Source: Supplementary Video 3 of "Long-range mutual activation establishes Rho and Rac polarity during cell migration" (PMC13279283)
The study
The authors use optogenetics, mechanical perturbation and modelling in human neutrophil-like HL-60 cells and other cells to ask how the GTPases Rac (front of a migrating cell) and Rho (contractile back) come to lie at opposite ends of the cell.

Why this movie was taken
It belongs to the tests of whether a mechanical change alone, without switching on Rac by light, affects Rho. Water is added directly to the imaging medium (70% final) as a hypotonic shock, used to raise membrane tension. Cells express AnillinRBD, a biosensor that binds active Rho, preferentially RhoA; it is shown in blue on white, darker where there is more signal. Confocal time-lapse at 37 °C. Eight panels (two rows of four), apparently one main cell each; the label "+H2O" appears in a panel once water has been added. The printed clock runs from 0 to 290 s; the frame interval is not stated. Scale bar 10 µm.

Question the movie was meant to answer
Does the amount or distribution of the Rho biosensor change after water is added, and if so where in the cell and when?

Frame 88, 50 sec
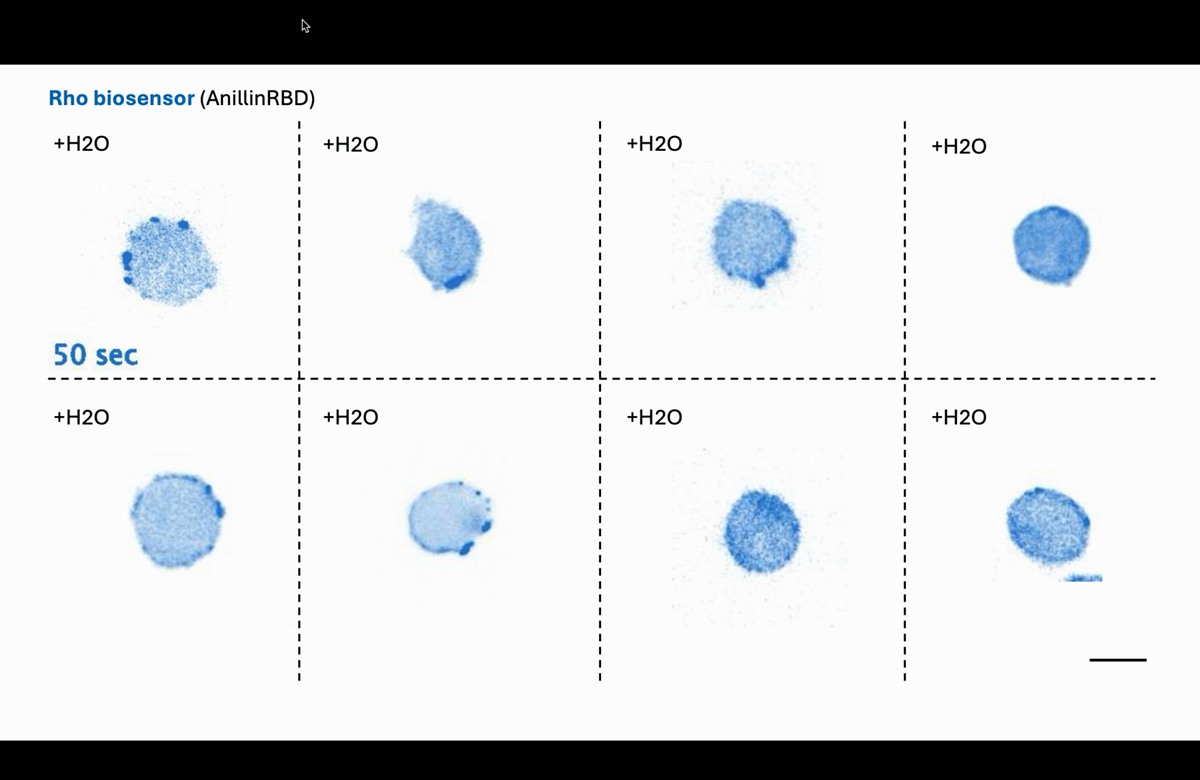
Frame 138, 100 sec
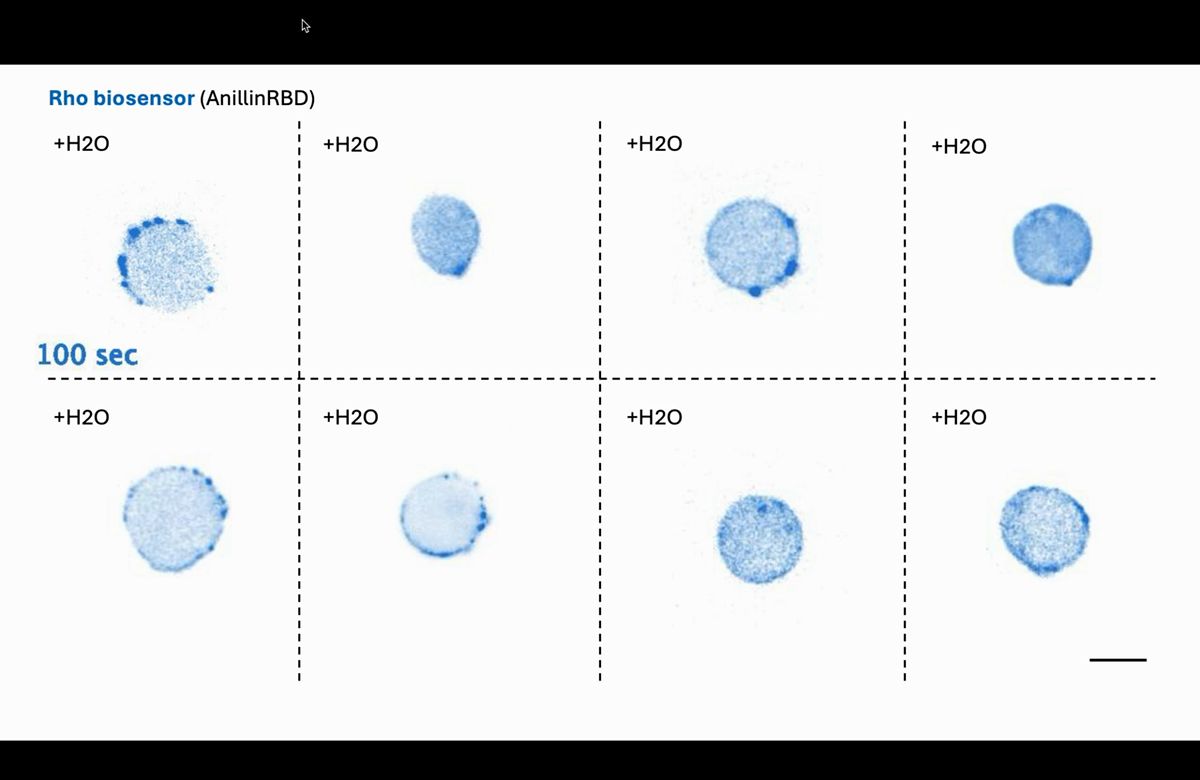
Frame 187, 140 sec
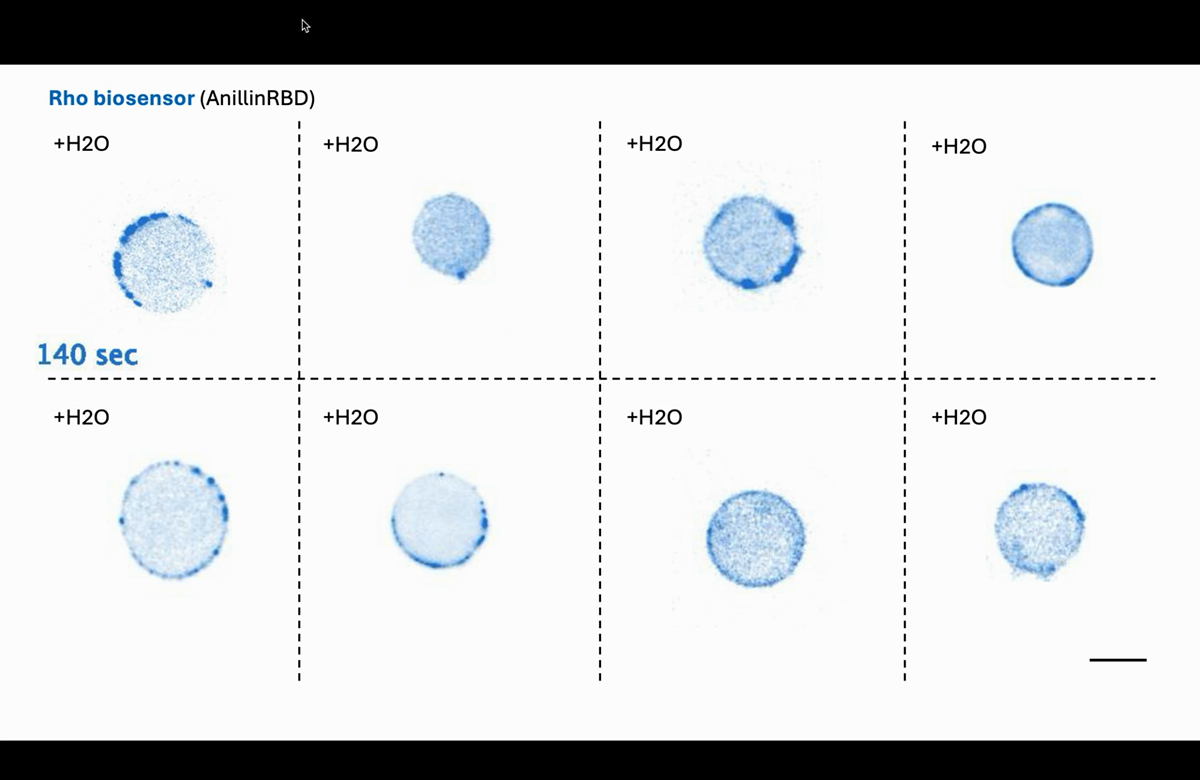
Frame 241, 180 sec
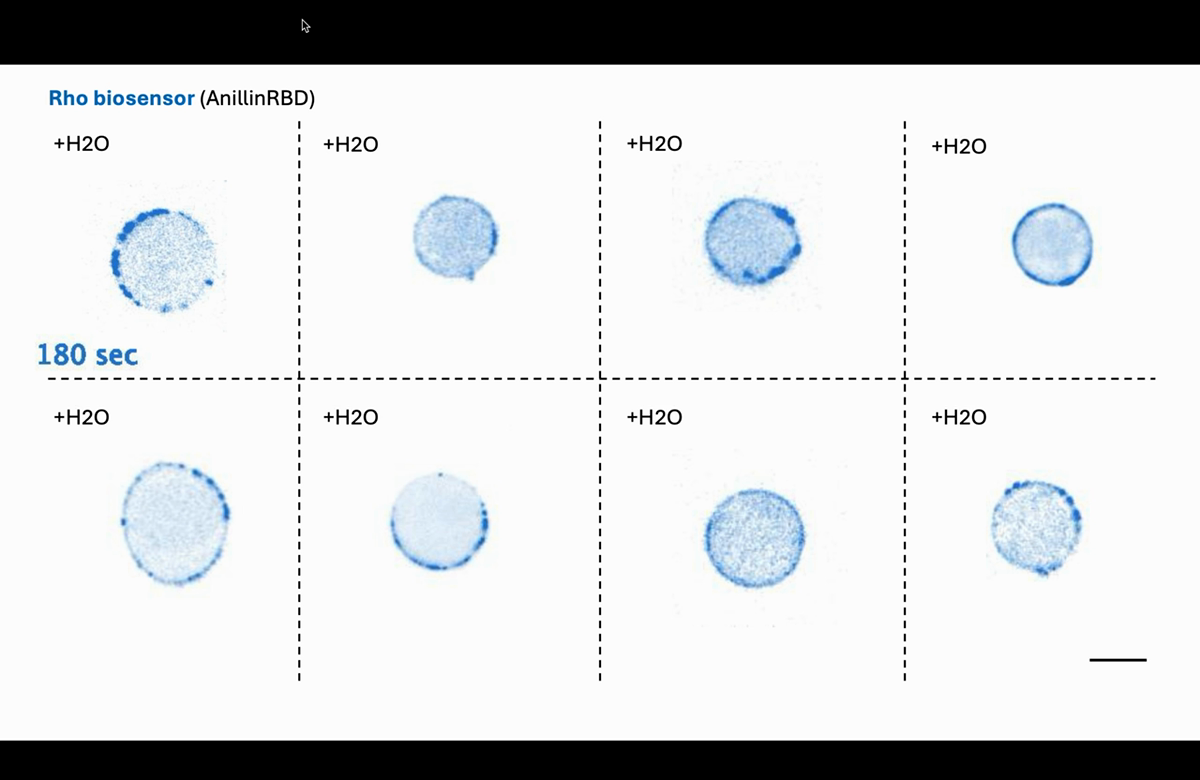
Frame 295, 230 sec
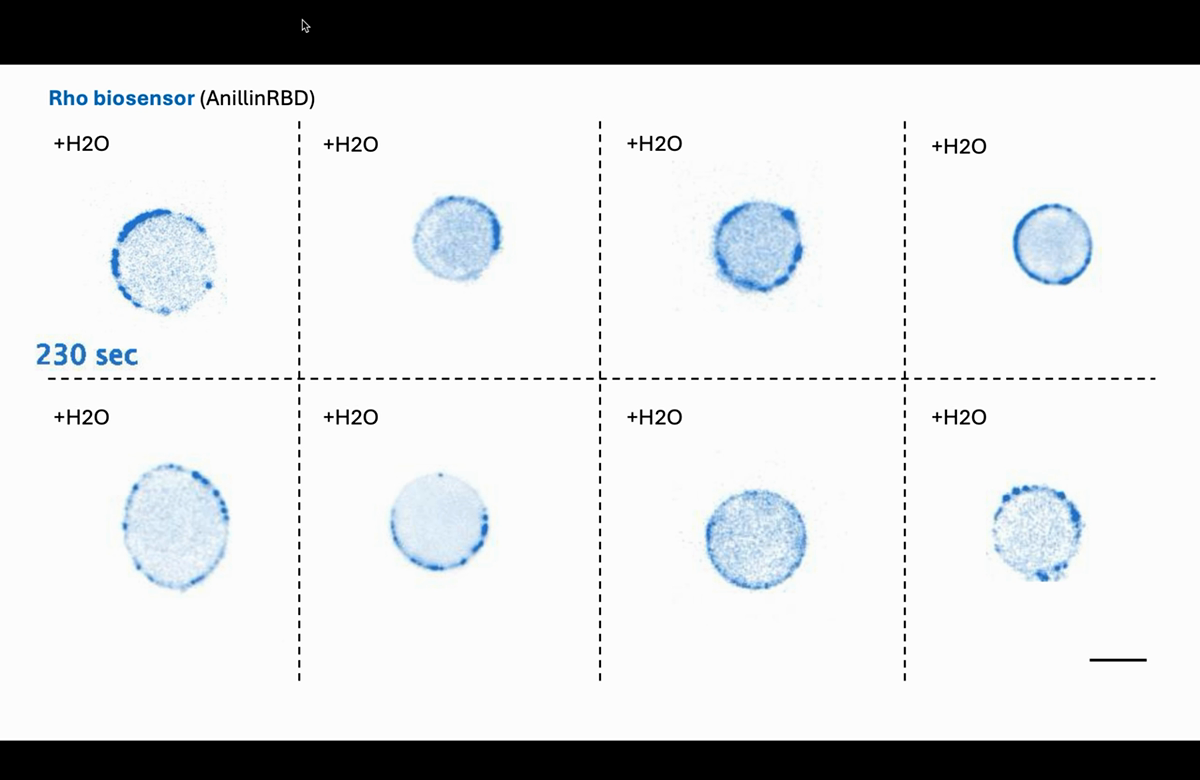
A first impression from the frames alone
The clearest Rho rim forms in a cell with little measured widening. Seen: this cell starts nearly diffuse and builds a near-complete rim from about 120 s, while its interior pales by about a third over 100-140 s with only 1-3% widening (notes). Other cells widen by about 20% with weaker edge gain. Dilution cannot explain that paling. Inference: membrane reserve, and not volume, may set when tension rises; a cell with little reserve would show a large Rho response for little swelling. Alternatives are swelling in height, a response to low ionic strength or calcium, or bleaching of the interior pool.

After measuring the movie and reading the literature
A clear Rho rim despite little sideways swelling
After water is added, one of eight cells gathers its active-Rho sensor into a crisp edge ring while its outline widens only about 5%, but a single focal plane cannot show how much that cell really swelled, and nothing in the film measures the membrane reserve or tension proposed as the cause.

What cannot be tested comes first: the film has no height, membrane marker, tension or salt control, so the proposed cause, a small membrane reserve, is untested.

The observation is mostly right, for 1 of 8 cells. After water, the fourth upper cell turns from an evenly filled disc into a thin ring that covers none of the edge before water, three quarters at 120 s and all of it by 160 s. Its interior drops by a third between 100 and 140 s. It widens more than the reader noted: diameter by 3-5%, area by about a tenth, then it shrinks back. It is the least widened late in the film and has the largest gain of edge over interior, but by ratio a well-swollen cell ties with it. The edge does not brighten; it holds its signal while the interior loses two thirds.

The argument that dilution cannot explain the paling is weaker than it looks. The single Rictor-knockout cell in Video 5 makes no strong ring, yet its interior falls to less than half with outline area up 24%. All eight wild-type cells pale more than their area predicts. Bleaching is too slow. Unseen swelling in height, or a plane off the equator, is the simplest reading, but it is inferred, and cell 4 is the most extreme of the eight. The ring is real recruitment: the knockout edge fades by about 40%, this one does not.

For the reserve idea the timing is mixed. By half-time cell 4 is slower than six of the other seven. By absolute gain it reaches +50 as early as any cell, at the lowest area for a +30 gain, and its first small rise precedes its widening. Area and edge gain trend negatively at 250 s (rho -0.69, p 0.06), but not at 120-150 s, and never for the ratio. Eight cells, perhaps displayed at different scales, cannot settle it.

The source paper reports the core event. Extended Data Fig. 3B's legend names cytoplasmic dilution with membrane recruitment, and panel C plots mean radius and mean Rho. One control in Extended Data Fig. 4F has the same look and widened visibly, so the look does not require little swelling. Fig. 6b,c shows a rim in 293T cells. The model makes Rho production switch on with tension. I found no per-cell comparison of swelling and Rho.

Elsewhere, caveolae as a membrane reserve limit swelling-activated current in heart cells, and HL-60 tension does not rise at moderate shock. What is left as new is one cell whose true volume is unknown. I score it low.

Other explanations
1. Small membrane reserve (reader's idea; about 15%). For: cell 4 reaches an edge-excess gain of +30 at the lowest area of the eight (1.10, though cell 1 is 1.11); reaches +50 at 130 s, tied first with cells 1 and 3; its statistical rim onset (60 s) precedes its area onset (90 s); area against edge-excess gain trends negative at 250 s (rho -0.69, p 0.06). Against: normalised half-times are late, ratio 152 s (six cells 86-136 s; only cell 2 later) and excess 129 s (six cells 74-118 s); +20 is reached only at 120 s, later than 6 cells; no area relation with ratio gain at any time (120-290 s: rho 0.48, 0.55, -0.07, -0.02, 0.02), nor with excess at 120-150 s (-0.14, -0.10). Timing is metric-dependent and does not decide.
2. Truly small volume gain, from volume regulation or Rho contraction (about 15%). For: diameter peaks at 130 s and falls as the rim strengthens. Against: whole-section signal falls to 0.54, so the rim in this plane does not account for the loss.
3. Low ionic strength or calcium as sole cause (about 5%). Not testable here; aspiration also raises Rho.
4. Bleaching, dilution or display alone, no recruitment (about 5%). Against: late interior slopes are only -12 to +5% per 100 s and pre-water slopes mostly rise, too slow for -34% in 40 s; the knockout edge fades and cell 4's does not. Unknown display floor remains.

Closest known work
Nearest, opened: PMC13279283 (source). Same rim and cytoplasmic paling, mean radius and mean Rho plotted together. Left over as new: only that 1 of 8 cells pairs a strong rim with little in-plane widening.
PMC4900667 (opened, passages): HL-60; 140 mOsm leaves tether force unchanged, 70 mOsm raises it and activates mTORC2; reservoirs discussed. No Rho sensor or per-cell volume in the passages read.
PMC2788708 (opened, passages): removing caveolae as membrane reserve speeds swelling of heart cells and promotes swelling-activated current. Same principle as the reader's idea; different cell, readout, and a direct manipulation of reserve.
Search results only, not opened: PMC5552771, PMC9859760, PMC11509677, PMC8371123, PMC7750460.

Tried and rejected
First segmentation cropped upper cells and merged debris; redone with checked outlines. Threshold effect on cell 4 size: none from 10 to 40. Baseline brightness as cause: no relation (rho 0.24, p 0.57). Bleaching as a main cause of paling: rejected on late slopes. Paling as proof of recruitment: rejected by the one knockout cell. My own argument that cell 4 is simply 'late', and so cannot have little reserve: withdrawn, because absolute gains and onset give a different order. Baseline is not flat: interior rises from 0 to 20-50 s in most cells and in the knockout.

